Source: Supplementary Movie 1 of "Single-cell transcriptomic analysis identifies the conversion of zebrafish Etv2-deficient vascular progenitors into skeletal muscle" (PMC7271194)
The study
The authors examine cells expressing etv2, a transcription factor gene active in early vascular and blood progenitors, using single-cell RNA sequencing and live imaging. They compare embryos carrying one or two disrupted copies of etv2 to ask what these cells become.

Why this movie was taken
It follows the reporter-labelled cells over time in a heterozygous etv2(ci32Gt)+/-; UAS:GFP embryo, for comparison with homozygous mutants filmed separately. Gal4 is inserted into the etv2 coding sequence, disrupting that copy, and drives GFP (green, the only colour) in cells that express etv2; the other etv2 copy is intact. Confocal time-lapse, single panel, lateral view, anterior to the left. Filming starts at the 9-10-somite stage, when labelled progenitors lie in the lateral plate mesoderm on both sides of the embryo. There are 52 frames; no clock or scale bar is visible in the frames supplied, and the frame interval is not stated.

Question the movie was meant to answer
What do the GFP-labelled cells do over time in position, shape and arrangement, and do they all behave alike?

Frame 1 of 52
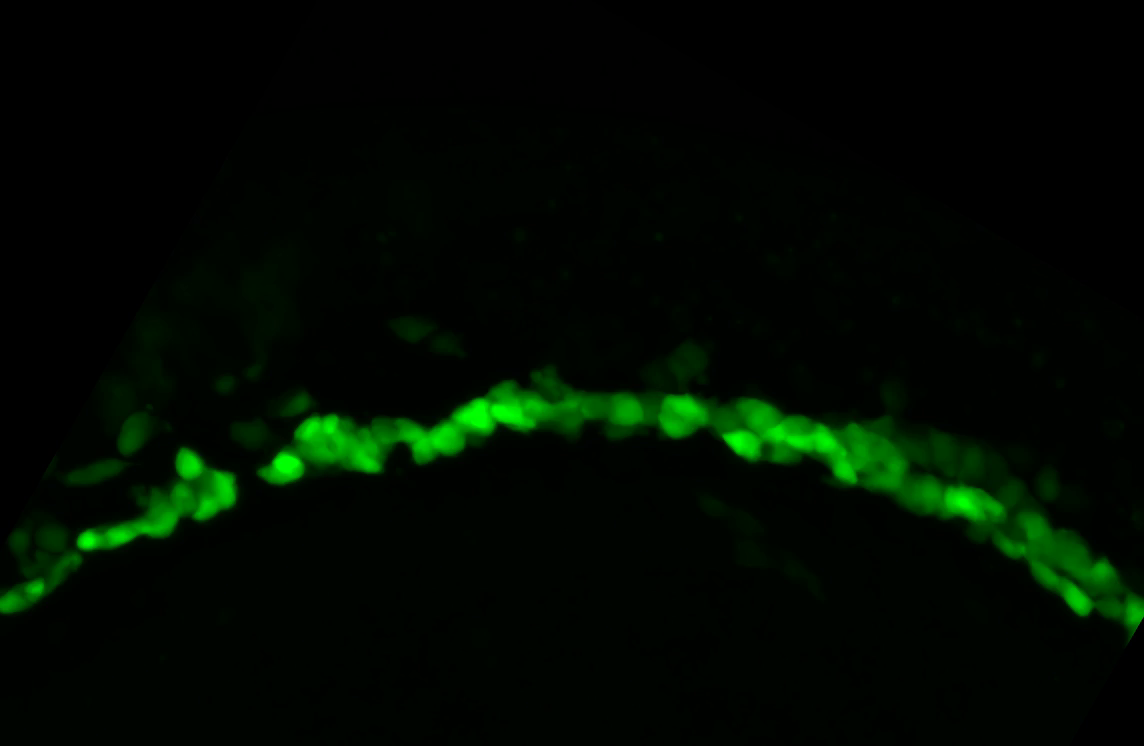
The lateral plate mesoderm is supplying the embryo's first vascular and blood progenitors, and at this stage they are still gathered in a strip along the flank, before any vessel exists. Etv2, an ETS-family transcription factor, switches on endothelial and some early blood genes. In zebrafish generally, the angioblasts among these cells then migrate to the midline and assemble the axial vessels, while other progenitors form blood, including myeloid cells anteriorly. Here Gal4 made from the disrupted etv2 copy drives GFP, so GFP reports etv2 promoter activity with a delay and can persist after that activity falls. The intact copy still supplies Etv2, so this embryo should show roughly normal behaviour against which to judge mutants, whose progenitors are known from other work to be able to take other mesodermal fates.

The strip is one to a few cells thick, and most of its cells are rounded and tightly packed, with no sprouts or tubes. Anteriorly it breaks into clusters with some elongated cells, so the population is already uneven. GFP also varies between neighbours, probably reflecting different onset times, etv2 activity or patchy UAS expression. Scattered dim cells lie dorsal to the strip; they could be weak or late expressers, early migrants, or deeper cells, perhaps from the opposite side.

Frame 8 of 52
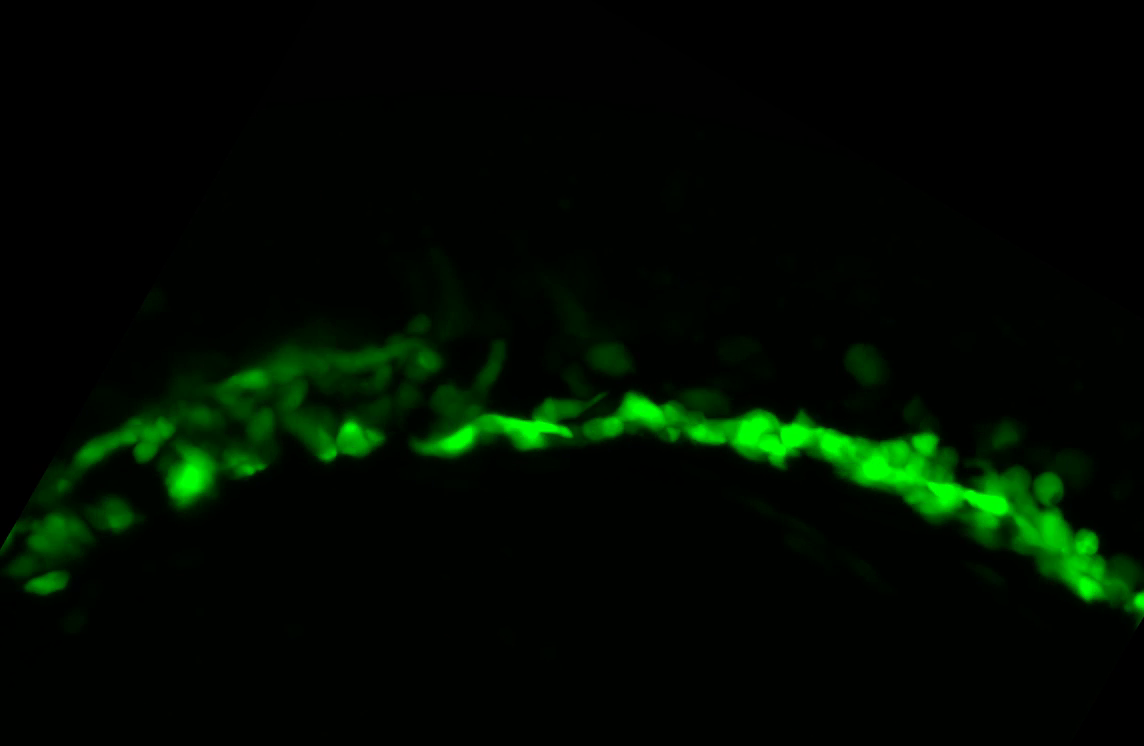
Anterior progenitors are leaving the flank and beginning to assemble into a cord, while the posterior strip remains largely packed. Dim cells gather dorsal to the anterior strip by frame 5. By frames 7-8 they have lengthened and lined up end to end, and the cord's posterior end has extended. The strip beneath has thinned and broken into clusters, which fits dorsomedial migration by angioblasts, probably toward an early axial vessel such as the dorsal aorta. Some cells may instead come from the opposite side, and no lumen is visible. The cord's dimness probably reflects its greater depth, or lower reporter levels. This favours migrating or deeper cells among the earlier note's explanations for the dim dorsal cells.

Mid-trunk cells stretch along the strip, and one slender cell now reaches dorsally. Posterior cells stay mostly rounded, with a few separate round cells dorsal to them. Behaviour therefore varies along the axis, consistent with the anterior-to-posterior progression of zebrafish vessel assembly, though differing fates could contribute.

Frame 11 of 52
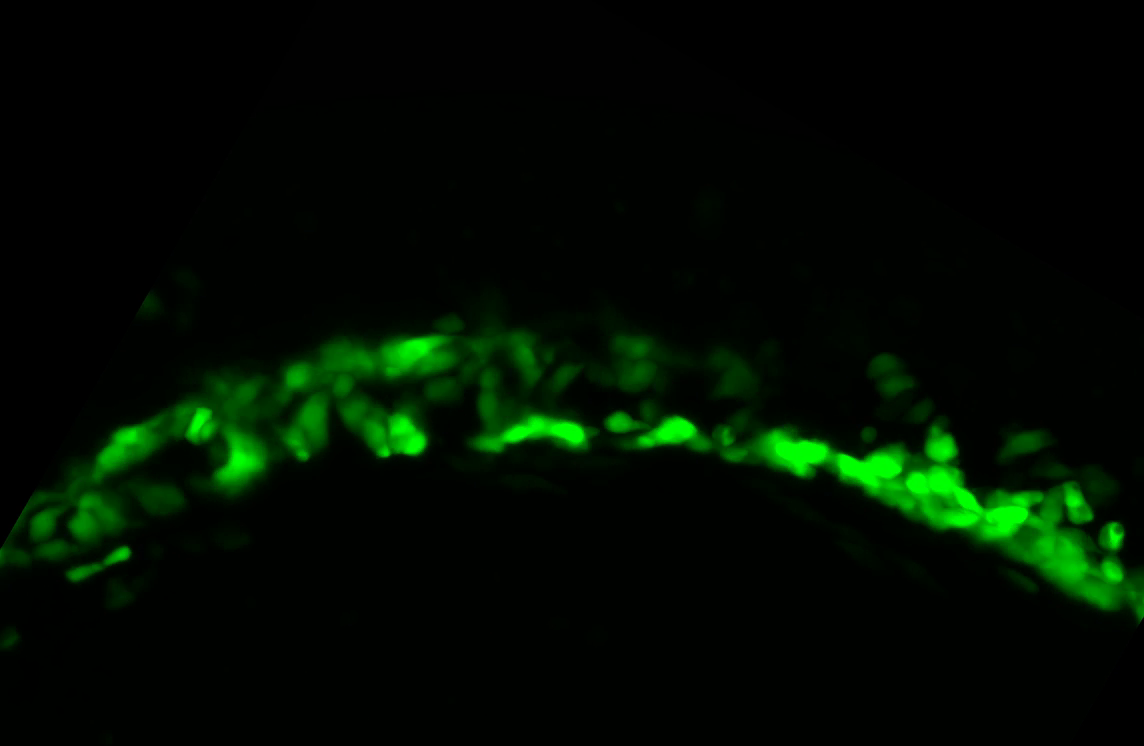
Angioblast migration is spreading posteriorly, and the mid-trunk is now repeating what the anterior trunk did first. The cord thickens by frame 10, as cells crowd in side by side, and by frame 11 a loose, patchy row of dim cells carries its line back over the mid-trunk. The strip below opens into short clusters with gaps, as expected if it is supplying those cells, though some may come from the opposite side. Anterior clusters also shift slightly posteriorly, probably by whole-tissue movement, but the new row extends well beyond that shift.

Wedge-shaped and elongated cells span the space between strip and cord anteriorly, consistent with cells en route or holding contact with both. Some cord cells brighten, so GFP is probably accumulating, or they have moved into better view. Posterior cells remain packed, but more now sit dorsal to the strip. At the anterior end, one oval cell becomes a separate dumbbell, either dividing or stretching to migrate; its fate is unclear.

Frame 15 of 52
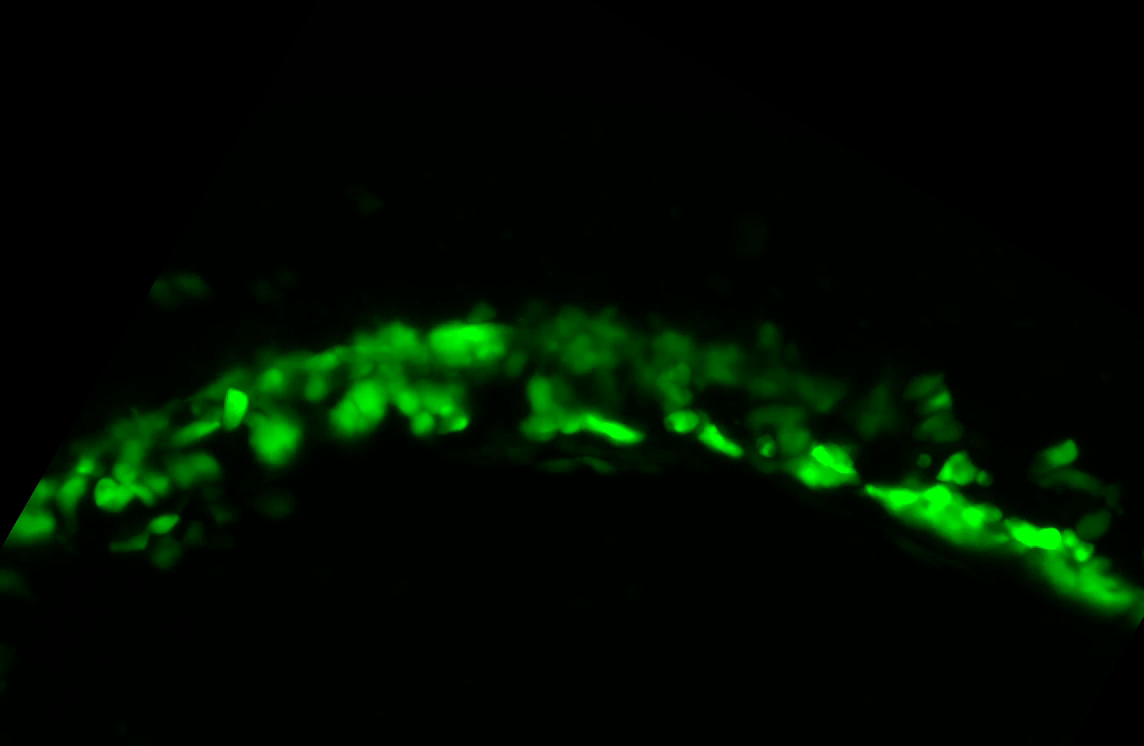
The axial cord is becoming a nearly continuous band through the mid-trunk as angioblasts accumulate and pack together. The patchy mid-trunk row has filled in and now trails toward the separate dorsal cells over the posterior strip. Whole-tissue drift explains part of that posterior reach, but not the added cells. The strip below keeps thinning and has opened a gap farther back, consistent with progressive recruitment.

Not every cell is completing the climb. Anterior wedge-shaped cells have rounded into compact clusters just beneath the cord, and a slender mid-trunk cell that spanned the gap has shortened beside the strip. Such ventral cells could be pausing or dividing, or could be a later-moving group: in zebrafish, later angioblasts contribute to the cardinal vein and other progenitors become blood. GFP alone cannot distinguish these.

The anterior dumbbell bends, then appears as two adjoining bodies, favouring division, though overlap with a neighbour remains possible. No lumen is resolved.

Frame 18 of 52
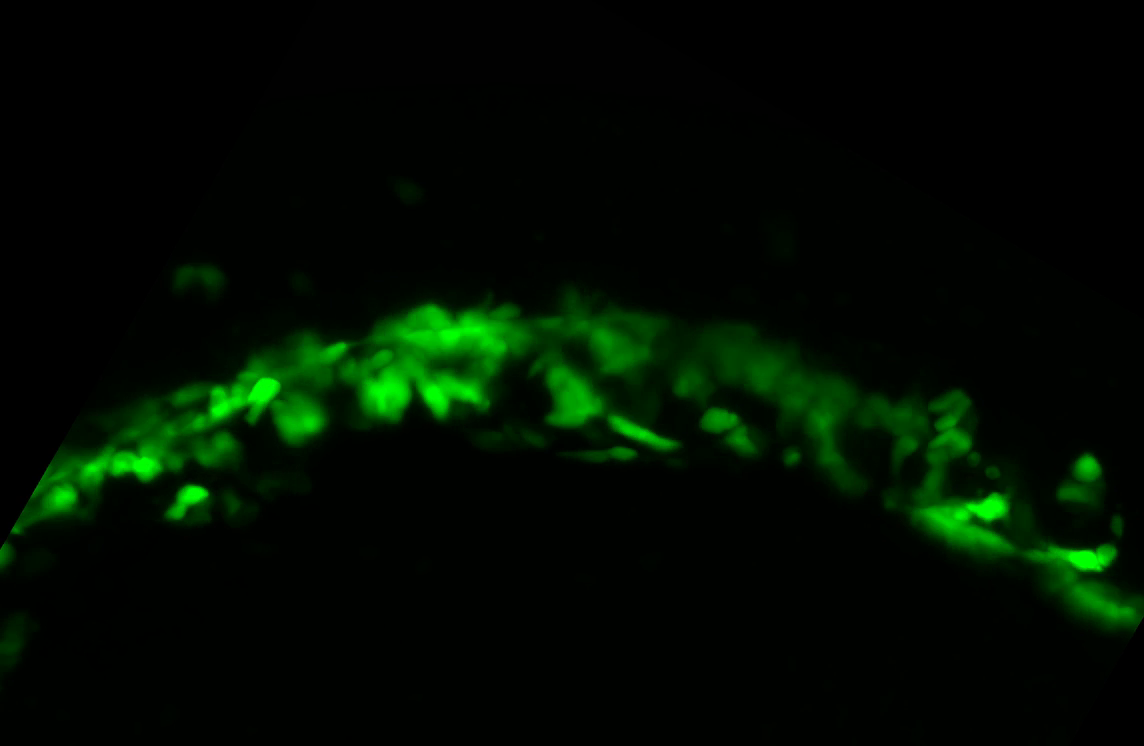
Posterior angioblasts are now joining the axial cord. The bright cluster at the front of the posterior strip dims and stretches dorsally into a column continuous with the cord by frame 16, and by frame 17 it has separated from the strip behind. The cord's trailing end meets the stack of dorsal cells, and by frame 18 a second column links that stack to the strip, probably a recruitment stream. The strip thins as expected if it supplies these cells; dimming along the climb probably reflects greater depth more than lost etv2 activity.

Slender cells at the mid-trunk's ventral edge stay there, lengthened along the axis, which favours a distinct or later-moving group over slow climbers. Near the posterior strip, a lobed cell with small round bodies beside it could be blebbing or dying, but its outcome cannot be followed.

The anterior "dumbbell" halves look joined again in frame 16 and compact by frame 18, so shape change now seems likelier than the division I favoured. No lumen is resolved.

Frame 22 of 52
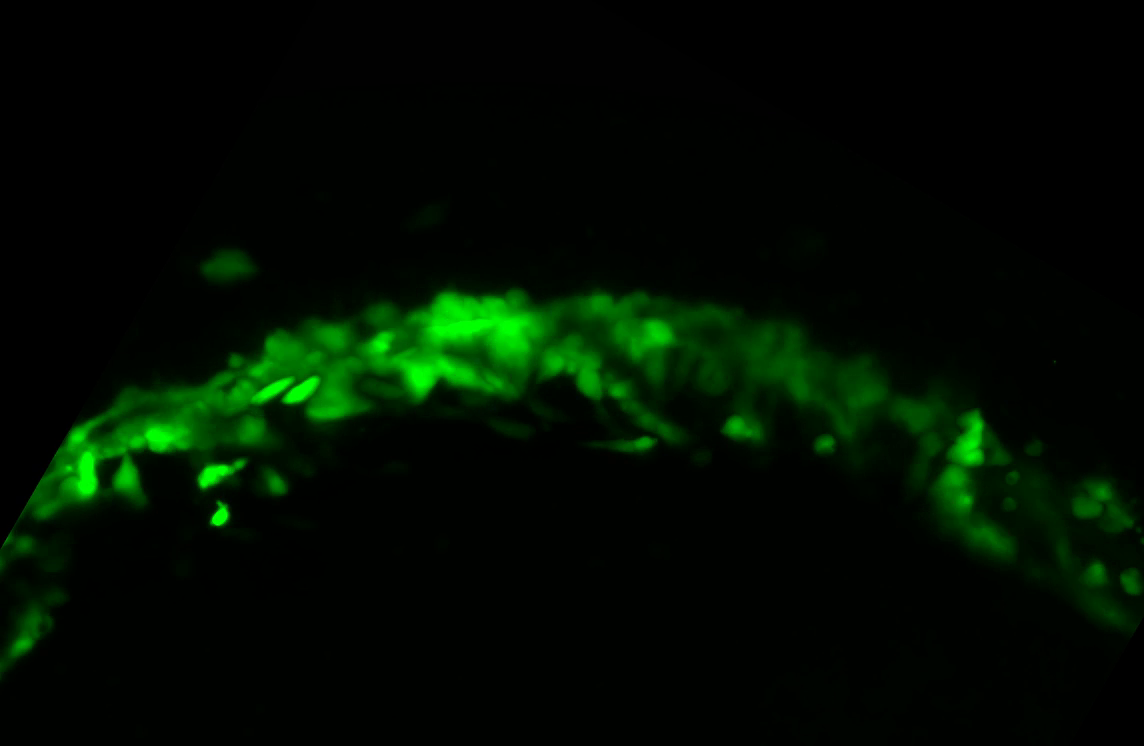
The anterior angioblasts are consolidating into a thicker, tighter band as cells beneath the cord close up against it. The compact clusters under the cord flatten along the body axis and the gap above them narrows, so some cells I took to be pausing are joining the assembly, either the cord itself or a second layer forming below it. GFP cannot yet separate artery from vein, and no lumen is resolved.

Progenitors may also multiply during assembly: one bright anterior cell broadens, becomes two-lobed by frame 20, and parts into two similar, parallel spindle-shaped cells by frame 21. Division with GFP inherited by both is plausible, and such progenitors do proliferate in other work (PMC3045372), but two outlines already overlapped there at frame 17, so two cells sliding apart would look the same.

Posteriorly, the recruitment column thickens as the strip thins, while bright cells near the strip's end become small, separate and round, perhaps dividing, detaching or adopting a blood fate. Slender mid-trunk cells still hold the ventral edge. The former dumbbell under the anterior cord stays a single compact cell until frame 21 and turns irregular, with a small bud, at frame 22. Below it a small bright body appears by frame 21, then grows a point, suggesting a motile cell, though a fragment remains possible.

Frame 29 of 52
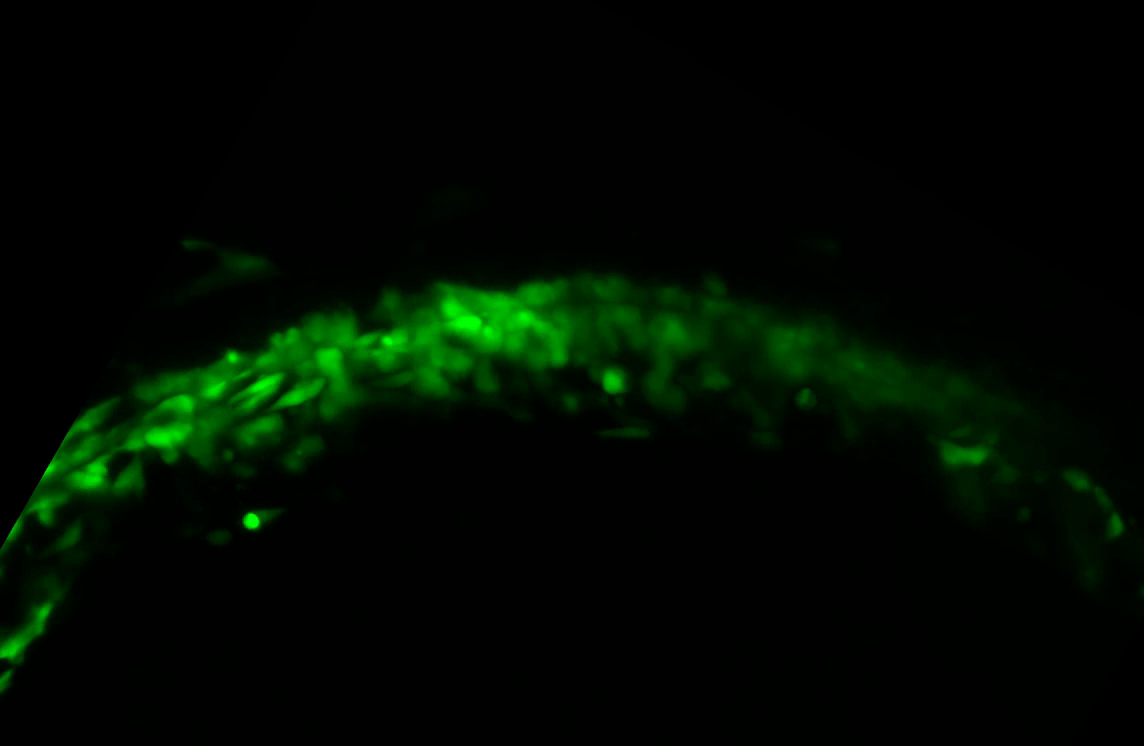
Most progenitors are now in the axial cord, and the posterior recruitment column is running down. Its cells dim and shorten to a remnant with one bright cell lying along the body axis, while the cord above extends smoothly past it. Farther back, separate round cells give way to a thin, curved chain by frame 25, probably by elongating and joining. The field-wide dimming at frame 25 is abrupt, so probably an imaging change rather than etv2 shutdown.

Not all labelled cells join. Beneath the anterior cord, the former dumbbell cell breaks into round bodies by frame 23, which mostly fade or disperse by frame 27, best explained by apoptosis. The pointed body below it rounds up and stays compact, so I now favour a dying cell or fragment over a motile cell; the dim wedge beside it at frames 28-29 could be a phagocyte, and a separate dim oval cell lies just anterior.

A lone labelled cell well dorsal to the anterior cord makes little net movement, but by frames 27-29 it has drawn out from a rounded body into two long arms along the body axis. It could be sending out processes to migrate, or lengthening as a muscle fibre does; it came into view already dorsal, so its origin is unknown. A gap under the cord at frame 25 opens ventrally, so it is not evidence of a lumen.

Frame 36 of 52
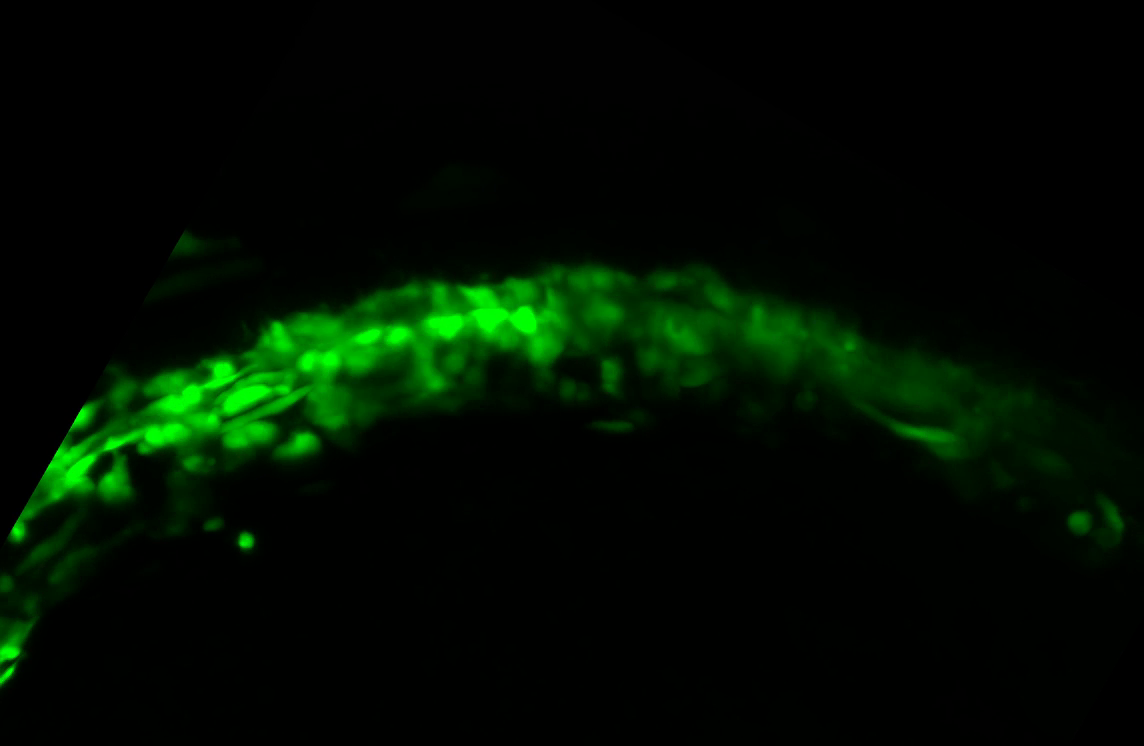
Recruitment is giving way to remodelling: the anterior angioblasts are lengthening along the body axis and tightening their contacts, as expected when loose progenitors become endothelial cords. Slender cells now form long, overlapping strands there, and brighter cells line up within the cord into the mid-trunk. Narrow dark slits separate the strands, but they could be spaces between cells, so a lumen is still unproven. One anterior cell rounds up brightly at frames 30-33 and is replaced by flatter cells at frame 34, probably a division.

Away from the vessel, the lone dorsal cell's two arms have become two straight, parallel fibres by frame 33, and a second dim dorsal cell is lengthening in place. Holding position while stretching fits muscle differentiation better than migration, though no muscle marker tests this.

Posteriorly, the last bright cell of the recruitment column draws out into a long spindle pointing up to the cord, suggesting late migration or alignment with it. At the far end, a dim round cell moves in from behind over frames 32-35; a brighter round one appears beside the curved chain only at frame 36, by division or arrival.

The slender mid-trunk cell still stays outside the cord. The compact anterior body persists while the neighbouring wedge shrinks into fragments and is gone by frame 35, weakening my phagocyte suggestion; the separate oval cell remains.

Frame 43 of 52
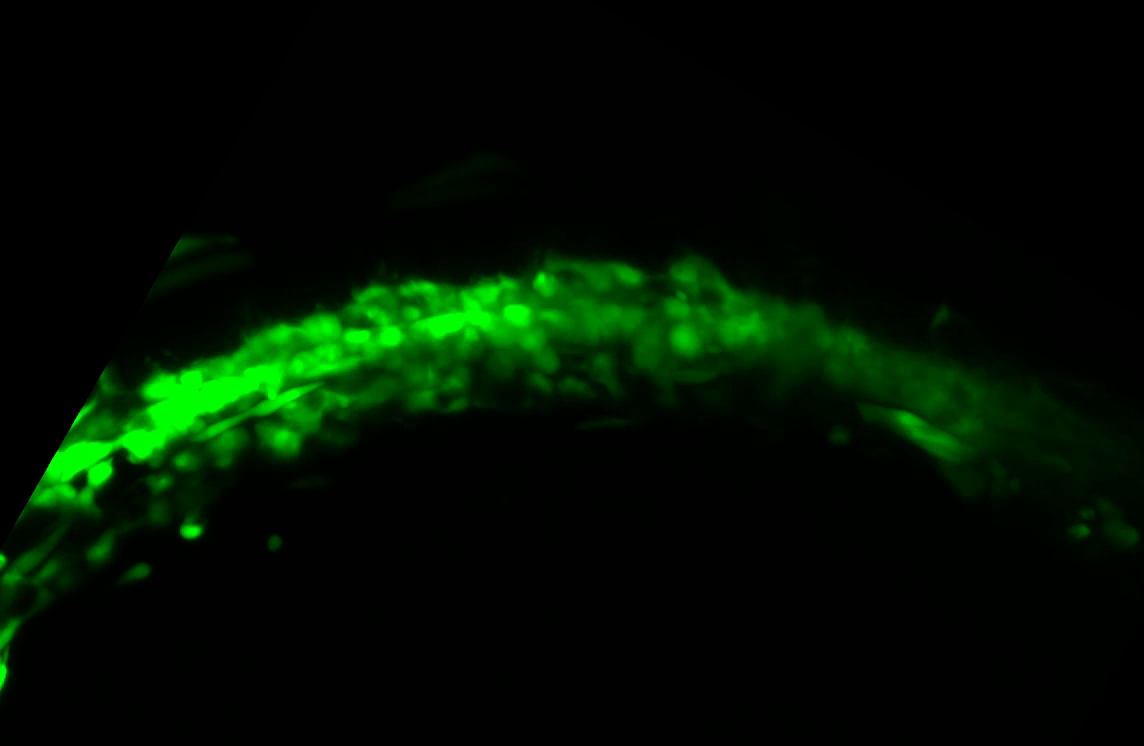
The anterior cord is consolidating as its GFP rises, while cells outside it follow different courses. Separate bright cells progressively merge into a nearly continuous axial band, and the mid-trunk row lengthens into a streak, consistent with maturing endothelial contacts and accumulating reporter; the compact body dims over the same frames, so brighter imaging alone does not explain the rise. Signal saturation hides the cell borders, so fusion or a lumen cannot be inferred. The long strands still run beneath as a distinct layer.

Sprouting may be starting. Along the mid-trunk dorsal edge, cells bulge outward from frame 39 without yet extending a process, but over the posterior cord a thin, upright process appears at frames 42-43, probably a sprout tip whose stalk is too faint to see clearly. The posterior spindle broadens into what look like overlapping cells, so recruitment there is not quite finished. Farther dorsally, the second dim cell has lengthened by about half since frame 36 without moving, strengthening the muscle-fibre reading.

Under the anterior cord, a teardrop cell yields a bright round cell beside a dimmer one, suggesting division or rearrangement. The compact body fades, supporting death, but the separate oval cell beside it brightens and shifts anteriorly, so it is probably alive. A separate elongated cell also brightens nearby, possibly myeloid. The far-posterior round cell becomes smaller bodies, either dividing or fragmenting.

